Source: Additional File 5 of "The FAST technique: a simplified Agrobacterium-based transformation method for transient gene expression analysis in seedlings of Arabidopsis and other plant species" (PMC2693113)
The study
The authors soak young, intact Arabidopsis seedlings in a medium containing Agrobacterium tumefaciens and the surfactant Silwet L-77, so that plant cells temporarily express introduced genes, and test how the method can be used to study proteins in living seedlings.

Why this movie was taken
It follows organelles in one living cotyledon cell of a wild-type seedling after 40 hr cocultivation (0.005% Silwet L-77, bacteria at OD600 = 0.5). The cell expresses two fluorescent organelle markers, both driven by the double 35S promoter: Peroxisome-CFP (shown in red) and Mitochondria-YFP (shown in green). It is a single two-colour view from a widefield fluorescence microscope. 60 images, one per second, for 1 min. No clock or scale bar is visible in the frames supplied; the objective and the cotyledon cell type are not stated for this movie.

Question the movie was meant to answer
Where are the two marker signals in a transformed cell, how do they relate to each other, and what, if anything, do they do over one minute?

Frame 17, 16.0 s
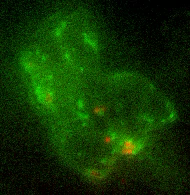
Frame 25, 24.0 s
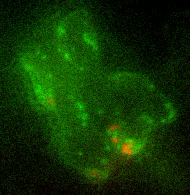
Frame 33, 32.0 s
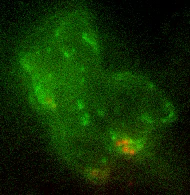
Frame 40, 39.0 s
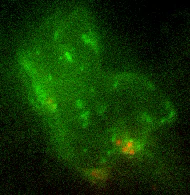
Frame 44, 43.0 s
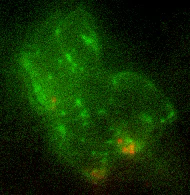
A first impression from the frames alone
Peroxisomes and mitochondria pause at the same spot, more than 40 s apart, before heading for the patch. Seen: the peroxisome pair stalls beside this faint mitochondrion at about 11-17 s and then runs to the patch. At 57 s a compact oval of mitochondria sits at nearly the same place, and at 58 s the line to the patch reaches back to it. The faint mitochondrion is recognisable there in many frames from 0 s to the end and hardly shifts. Inference: a fixed structure such as an actin branch point, strand junction or ER/plasma-membrane anchor could hold the still mitochondrion and make passing organelles of both kinds pause. The notes describe the two events separately but do not link them. Two events in projection could be coincidence.

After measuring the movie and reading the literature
One pause, one pass beside a still mitochondrion
In one plant cell, one pair of peroxisomes stopped for about seven seconds beside a mitochondrion that never moved, and one group of mitochondria crossed the same spot forty seconds later without a clear stop, so a shared stopping place is not shown.

Two tests that the claim needs come first. A cause cannot be tested: there is no actin, ER, depth or second movie. A test of whether pauses cluster at still mitochondria could be run with few tracks, and outside the crowded patch it gave no support: 3 of 17 peroxisome pauses lay within 4 px of a persistent green spot, against 12% for shifted positions (p = 0.30).

The claim joins two events in one cell. A pair of peroxisomes and, forty seconds later, a group of mitochondria are said to pause beside a faint, immobile mitochondrion before entering the patch.

The first event, one of one, is real. The mitochondrion is found in 60 of 60 frames with about half a pixel of scatter, where empty places give 2-3 px. It is as bright without peroxisomes as with them, so it is not spillover, and the field does not drift. The pair sits 2.9 px away for 11-17 s with a net shift under 0.1 px, then runs to the patch at 3.5 px/s.

The second event, none of one, is not a pause as described. The oval at 57 s lasts one frame, between displacements of about 18 and 7 px. Its front does lie near the site at both 55 and 56 s, so a hesitation of up to about 2 s is not excluded. Both organelles share this stretch of corridor in projection; beyond it their paths part by several pixels.

Other stops argue against a special site. A single peroxisome stayed still for 5-16 s at 20 px from any persistent green spot, and the pair itself slowed 10 px short of this one. That single peroxisome began to drift as the pair left, which hints at a common release, but with two objects only.

Measurements against my reading: over all 41 pauses, 15 lie near green spots (p = 0.00025). Most of that excess comes from the patch and the bottom spots, where both markers crowd, so it cannot speak for this site, though it does not exclude association there. The mitochondrion's mean position also differs by half a pixel during the dwell, the size of its scatter. Seventeen partly dependent pauses give little power.

The source paper reports only different populations of motile puncta. Pausing of peroxisomes and mitochondria at cortical microtubules is already reported in a review citing Hamada et al. 2012, and run-and-pause motion is established. What remains is one example of a peroxisome pair halting beside a still mitochondrion, cause unknown.

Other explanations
(a) A fixed node (ER junction, ER-plasma-membrane contact, cortical microtubule or actin branch) holds the mitochondrion and stops passing organelles of both kinds: about 0.1. For: immobile mitochondrion, shared corridor, up to 2 s front hesitation. Against: no mitochondrial pause at 57 s; pauses not clustered on still spots outside the patch; beyond the site the 58 s line runs several px to the right of the peroxisome route. Structure untested. (b) Direct peroxisome-mitochondrion contact holds the pair: about 0.1. For: pair centroid 2.9 px away and a tight hold; the mitochondrion's mean y reads 112.0 px during the dwell and about 111.5 before and after, a shift of the size of its scatter. Against: it is not carried off when the pair leaves. Contact cannot be resolved in widefield projection. (c) A common mechanical or actin event sets the release time, compatible with any of the others. For: a single peroxisome 32 px away begins to drift at 17-18 s, as the pair leaves. Against: red activity in the patch at 18 s is not exceptional; it is highest at 29 s; two objects only. (d) Bleed-through, drift or frame repetition: excluded as the cause of the pause.

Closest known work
Nearest opened: PMC3402901 (passages), a review stating that RNA granules, Golgi bodies, peroxisomes and mitochondria all pause at cortical microtubules, citing Hamada et al. 2012 (original searched for, not found). Same: several organelle kinds pause at fixed cortical structures. Differs: here no cytoskeleton is imaged, and only one peroxisome pair demonstrably paused. Left as new: one example of a peroxisome pair halting beside an immobile mitochondrion. Others: PMC13680970 (passages): peroxisomes and mitochondria alternate runs and wiggling pauses; microtubule anchors lengthen pauses; no shared waypoint in passages read. PMC4033215 (passages): persistent ER regions as potential anchor sites. PMC7094074 (passages): ER remodels around fixed nodes. PMC13012880 (opening read): simultaneous tracking of peroxisomes and mitochondria; no match for pause, stationary or anchor. PMC4740372 (passages): sustained peroxule-mitochondrion interactions in high light; no peroxule is resolved here. PMC7125145 (keywords matched only its references): Miro2 tethers ER to mitochondria, per its abstract.

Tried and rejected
Red-to-green bleed-through as source of the still mitochondrion: rejected. Drift: rejected. Pause of the mitochondrial oval at 57 s: rejected. Pauses outside the patch clustering at persistent green spots: not supported, 3 of 17, p = 0.30, low power. All-pause excess (15 of 41, p = 0.00025): kept as a result against my reading but not usable as evidence for this site, since it is confounded by the patch, and 42% of all red track points are also within 4 px. Patch-wide event at 18 s as release trigger: not demonstrated. Pauses are not independent (several per track), and tracks at the patch may swap identity. The first script failed on a missing module.

